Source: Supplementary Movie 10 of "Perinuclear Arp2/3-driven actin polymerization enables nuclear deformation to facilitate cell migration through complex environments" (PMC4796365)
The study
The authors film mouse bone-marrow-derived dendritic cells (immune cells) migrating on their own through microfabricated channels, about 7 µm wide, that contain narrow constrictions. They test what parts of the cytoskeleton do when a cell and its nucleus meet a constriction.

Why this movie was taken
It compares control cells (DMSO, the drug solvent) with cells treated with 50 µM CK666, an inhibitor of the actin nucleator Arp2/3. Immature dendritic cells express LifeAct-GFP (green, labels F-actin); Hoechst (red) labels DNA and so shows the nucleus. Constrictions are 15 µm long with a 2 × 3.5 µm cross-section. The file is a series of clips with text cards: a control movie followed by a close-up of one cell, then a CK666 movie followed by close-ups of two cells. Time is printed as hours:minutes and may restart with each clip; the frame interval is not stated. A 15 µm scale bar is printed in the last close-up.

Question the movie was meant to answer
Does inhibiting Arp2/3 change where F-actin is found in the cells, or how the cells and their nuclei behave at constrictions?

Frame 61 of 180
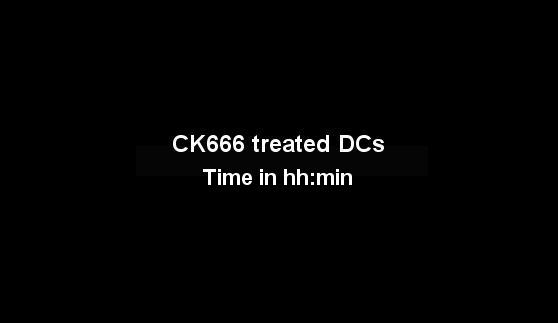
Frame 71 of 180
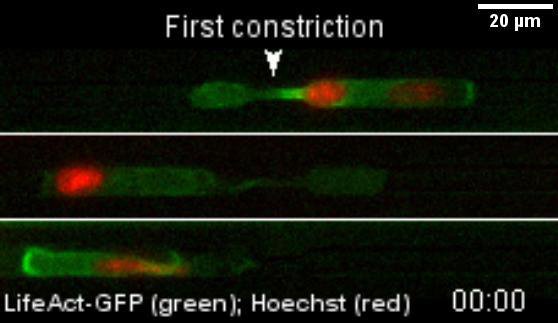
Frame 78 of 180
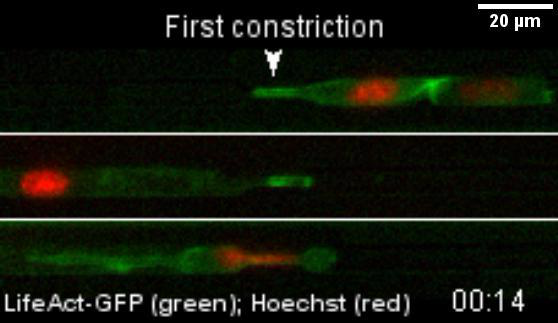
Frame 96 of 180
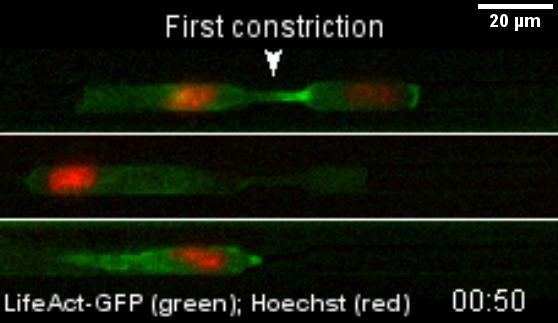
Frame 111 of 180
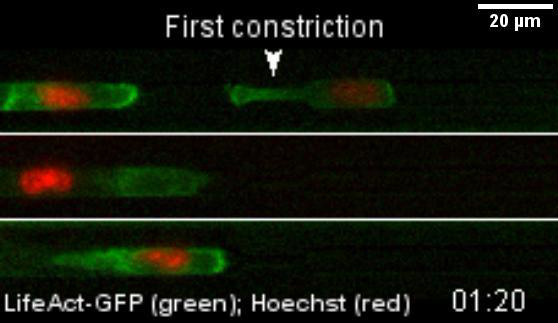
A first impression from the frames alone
A treated cell keeps a flanking nuclear F-actin pool yet passes slowly, while another treated cell passes fast with little pool. Seen: LifeAct lines both sides of the nuclear strand within the control range, although passage takes about 16 min. The passing close-up (frames 175-180) crosses in about 4-6 min with a strand dimmer than its own cell average. Inference: total F-actin beside the nucleus does not predict speed. The filaments under CK666 may be of another type (formin-made or compacted), or inhibition may be incomplete.

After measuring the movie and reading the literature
Treated cell with actin pool moves backward
The one drug-treated cell that keeps actin beside its squeezed nucleus is moving backward through the gap, its actin level is like that of untreated cells held equally long, and the paper already reports that a minority of passing treated cells keep this actin.

The tests that would settle the cause are missing: a volume marker, Arp2/3 or formin labelling, formin inhibition, and a second Arp2/3 block. None can be run on these files, and there is only one CK666 movie. What follows separates what is seen from what is inferred.

When a dendritic cell squeezes its nucleus through a 2 µm gap, actin gathers beside the nucleus. The first reader compared one CK666 cell that keeps this pool but passes slowly with one that passes fast with little pool, and concluded that the amount of actin does not predict speed.

Seen: the pool is there in the one cell. Strand LifeAct rises from 1.1-1.3 times the cell mean before entry to 2.0-3.0 in frames 88-94, within the 1.67-2.88 of five DMSO passages; the fast CK666 cell has 0.98 in its single squeezed frame. But the first cell moves leftward, from x=325 to x=209, across the neck at 246-302. It is a backward crossing with a neighbour behind it, and of the quoted 16 min only 4 frames, about 8 min, have at least 20% of the DNA in the neck. The two cells are not a matched pair.

The inference is weak. In 10 of 10 Movie 9 DMSO passing cells the pool maximum rises with dwell (rho 0.86), and the backward CK666 cell (2.57) resembles the three controls with equal dwell (2.52, 2.73, 2.88). Against this, a maximum over more frames is biased upward, and first-frame pool against dwell is not significant (0.47, p 0.17). Nor does dwell explain the fast cell, which is below four of four one-frame controls. Neck actin also stays high after the nucleus has left (3.05 at frame 97, up to 3.34 in controls), so compaction or drawn-in cortex remains possible. An n=15 correlation from a check used wrong dwell counts and is withdrawn.

The paper already holds the core. Fig. 4a reports accumulation in about 40% of 30 passing CK666 cells; Fig. 4g and Supplementary Fig. 9B show passing without a pool; Fig. 2b finds passage time unchanged; the Discussion says actin sets whether the nucleus passes and myosin II how fast. Incomplete inhibition is plausible, since CK-666 does not block branching by ArpC1B complexes, but it was not tested here.

What I did not find in the paper is the backward direction of this cell. One drug-free cell in Movie 5 also crosses backward with bright neck actin, by eye in a kymograph. Two cells, one of them unmeasured, make this a small correction to the movie rather than a new finding.

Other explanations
(a) Formin-made filaments under CK666, about 8%. Untested here. Against: mDia1 loss did not change passage rate (Fig. 2a), without CK666.
(b) Compaction or cortex drawn into the neck, rather than new filaments, about 15%. For: no volume marker; neck actin stays high after the nucleus leaves, 3.05 in this cell and up to 3.34 in controls. Against: the same neck before entry gave 1.10-1.27 and the passing CK666 strand 0.98.
(c) Artefact (Hoechst bleed, chroma compression, neighbour), under 5%. Against: green is weak over the wide nucleus and strong in the neck, at times at its edges.
(d) Leftover or preformed pool, or neighbour contact, special to the backward crossing; about 10%, overlapping the main explanation. For: green in the neck at f71 and f74-75. Against: 1.10-1.27 at f84-85, then a rise.

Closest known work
PMC4796365 (opened, source): nearest. Same finding at population level (Fig. 4a, Fig. 2b, Discussion). Left as new: only the backward direction of this one cell and a small dwell comparison.
PMC11316031 (opened, passages): CK-666 fails to block branching by ArpC1B complexes and has no impact on macrophage motility; a plausible reason for residual pools; other cell type, no nuclear squeezing.
PMC12583611 (opened, passages): formin-dependent nuclear F-actin in HT1080 cells in 3 µm channels, insensitive to CK-666; a different, intranuclear pool.
PMC4728353 (abstract opening only): mDia2 at the cytoplasmic side of the nuclear envelope.
PMC9581539 (abstract opening only): formins, Arp2/3 and Ena/VASP in dendritic cell migration.

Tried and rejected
Forward slow passage: rejected by the nuclear track. Pool unrelated to dwell: not supported in 10 Movie 9 DMSO cells (rho 0.86), but that test has maximum-sampling bias and the unbiased first-frame version is not significant (0.47, p 0.17). The n=15 correlation of a check is withdrawn for wrong dwell counts. Repeated frames: none within clips. Saturation: none in the key frames. Transverse profiles: failed for the CK666 cell. Latrunculin lanes seen as kymographs only. Second CK666 cell (dim nucleus): repeated leftward partial entries f105-108 and f120-137, weak neck actin by eye.

